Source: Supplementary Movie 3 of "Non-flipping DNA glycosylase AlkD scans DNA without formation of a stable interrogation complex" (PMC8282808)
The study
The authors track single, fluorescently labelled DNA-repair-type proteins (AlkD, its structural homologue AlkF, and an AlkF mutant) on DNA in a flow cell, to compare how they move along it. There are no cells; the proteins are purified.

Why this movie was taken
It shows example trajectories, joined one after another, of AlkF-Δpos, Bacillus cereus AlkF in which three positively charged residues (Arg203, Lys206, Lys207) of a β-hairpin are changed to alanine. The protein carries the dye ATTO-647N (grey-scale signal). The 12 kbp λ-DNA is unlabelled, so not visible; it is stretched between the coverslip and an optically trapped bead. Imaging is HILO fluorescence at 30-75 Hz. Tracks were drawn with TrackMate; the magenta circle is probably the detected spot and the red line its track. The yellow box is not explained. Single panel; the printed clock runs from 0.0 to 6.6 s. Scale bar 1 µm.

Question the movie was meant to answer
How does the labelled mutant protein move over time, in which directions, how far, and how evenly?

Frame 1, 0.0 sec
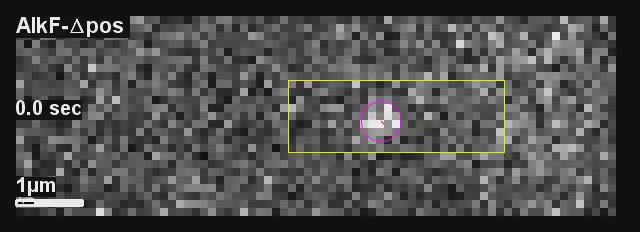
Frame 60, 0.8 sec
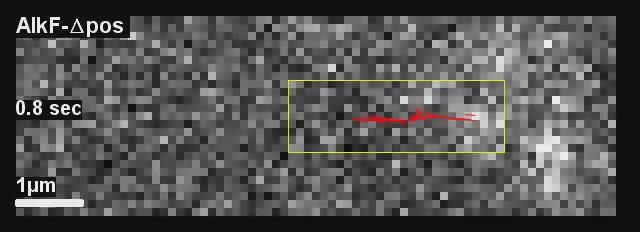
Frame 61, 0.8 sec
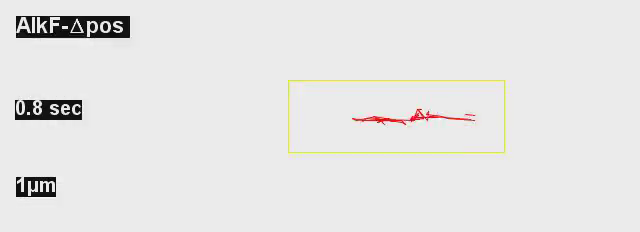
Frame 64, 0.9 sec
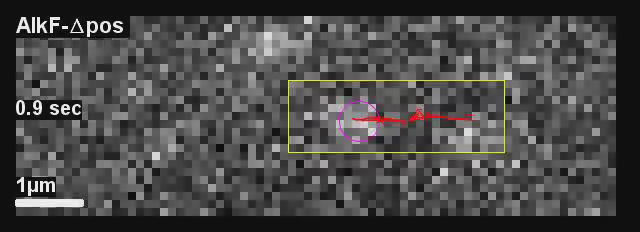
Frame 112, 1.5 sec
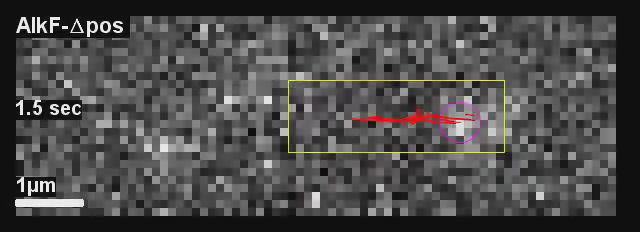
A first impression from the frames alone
AlkF-Δpos diffuses about as fast as frictionless groove-tracking would allow, and about three times faster than unmutated AlkF. In the frames, the spot travels 1.25-1.9 µm along one axis within 0.65-1.15 s. The steps average about 0.9 µm²/s (0.6-1.5 between visits). By the same measurement, four visits of unmutated AlkF in the companion movie give roughly 0.3 µm²/s. From other work, ideal groove-tracking sliding is limited to about 0.9-1.3 µm²/s for hOGG1 and EndoV (PMC6300609). My inference is that the hairpin charges act as a brake, perhaps by holding the protein in the groove. Without them the protein may slide with little friction, stop following the helix, or hop more. A quicker search might come with poorer interrogation of each site. Localization error and few, chosen clips could inflate the value.

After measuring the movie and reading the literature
Removing hairpin charges lets AlkF scan DNA faster
In seven example clips, a DNA-binding protein that has lost three positive charges on a finger-like loop moves along DNA roughly two to three times faster than the normal protein does in four clips, close to the top speed calculated for following the helix, which is what the source paper itself reports from hundreds of tracks.

AlkF is a bacterial DNA-binding protein with a positively charged hairpin thought to enter the DNA major groove. In the Δpos mutant three of those charges are gone. The first reader noticed that the mutant runs along DNA about three times faster than normal AlkF, near the limit for frictionless sliding along the helix.

What decides the mechanism was not tested: larger labels, single mutants, a salt series and unselected tracks are not in these files. The movies can only show speed.

The speed difference is there. I recovered the spot centre in every frame. In 7 of 7 mutant visits diffusion is faster than in 4 of 4 AlkF visits (p = 0.003). The mutant gives 0.93 µm²/s, or 1.04 after correction for noise and blur; AlkF 0.30-0.38 and AlkD about 0.1. The rate is nearly constant from 14 to 135 ms and sideways movement is small, so noise is not creating it. At a matched lag near 95 ms the ratio is 2.7.

Several measurements weaken the number. Visit 1 contains three suspiciously long steps; without it the ratio is 2.4. The mutant spots are dim: an independent detector agrees with the circle in 68% of frames, against 99% for AlkF. Restricting to those frames gives ratios of 2.2-2.7 with p = 0.015-0.045, and leaves visit 5 with almost no data, because a brighter glow at the strip's edge captures the detector. Circles there are still local brightness maxima in 83% of frames, against 19% at random positions. I trust the direction, and a factor of two to three.

The reader's ceiling of 0.9-1.3 belongs to other proteins; the paper gives 0.80 for AlkF and its mutant. Four of seven visits exceed it at matched lags, which is within scatter. The charge-brake idea is plausible, but the clips cannot tell low-friction sliding from hopping.

The paper already contains the finding: average diffusion rises more than fourfold without the charges, explained by weaker contact and possible hopping, from 659 and 470 tracks. Figure 2d-e plots the shift, Figure 3a the salt dependence, Figure 3b the trade-off between coverage and repeat visits. EndoV exceeding the limit and low-friction Cas9 mutants are precedents.

What remains new is a footnote: the mutant's plotted values at 50 and 100 mM salt lie above the paper's own limit. The finding is real, but it is a stated result of the source paper.

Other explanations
1) Localization noise inflating D: rejected, about 2%. MSD/2t nearly lag-independent to 135 ms, pooled adjacent-step correlation slightly positive (0.056), y MSD about 0.003 µm²; paper's precision 18.7 nm, error 0.0066 µm²/s. 2) Frame-rate difference: rejected by matched lags, about 2%. 3) Mislinks in the dimmer Δpos movie: partly supported. Three large steps in visit 1, only 68% detector agreement, and a weaker ratio (2.2-2.7) after filtering; visit 5 cannot be checked this way. Probably changes the size, not the direction; about 15% for a material share. 4) Hand-picked clips: likely to affect exact values; the paper's full data go the same way. The paper did not blind the analysis. 5) Brighter AlkF spots, possibly multiply labelled or oligomeric: not excluded, about 10%. 6) Groove-tracking with low friction and no hopping: about 40% for the movie's condition, since D of 0.83-1.04 is within scatter of the 0.80 ceiling.

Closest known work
Nearest: PMC8282808 (source, opened): same protein, mutant, speed-up, hopping and trade-off; nothing of the finding is left as new, except the footnote that Δpos values in Fig. 3a pass the paper's own 0.80 limit. PMC6300609 (passages opened): same group and assay; EndoV exceeds the helical-sliding limit (limits: hOGG1 0.89, EndoV 1.3 µm²/s), salt dependence examined; different proteins. PMC8266852 (passages opened): Cas9 residues gripping DNA mutated to reduce sliding friction; same principle, different protein, far lower D. PMC4263358 (title and abstract only): simulations of affinity and hydrodynamics in sliding.

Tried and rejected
Tested as ways to remove the difference: noise and blur correction, lag dependence, y-axis control; matched lags across frame rates; simulated walks and removal of visit 1; restriction to frames confirmed by an independent detector, which weakened the difference and left visit 5 without usable data; local-maximum check against random positions. White frames are three-frame joins, no data frame repeats.

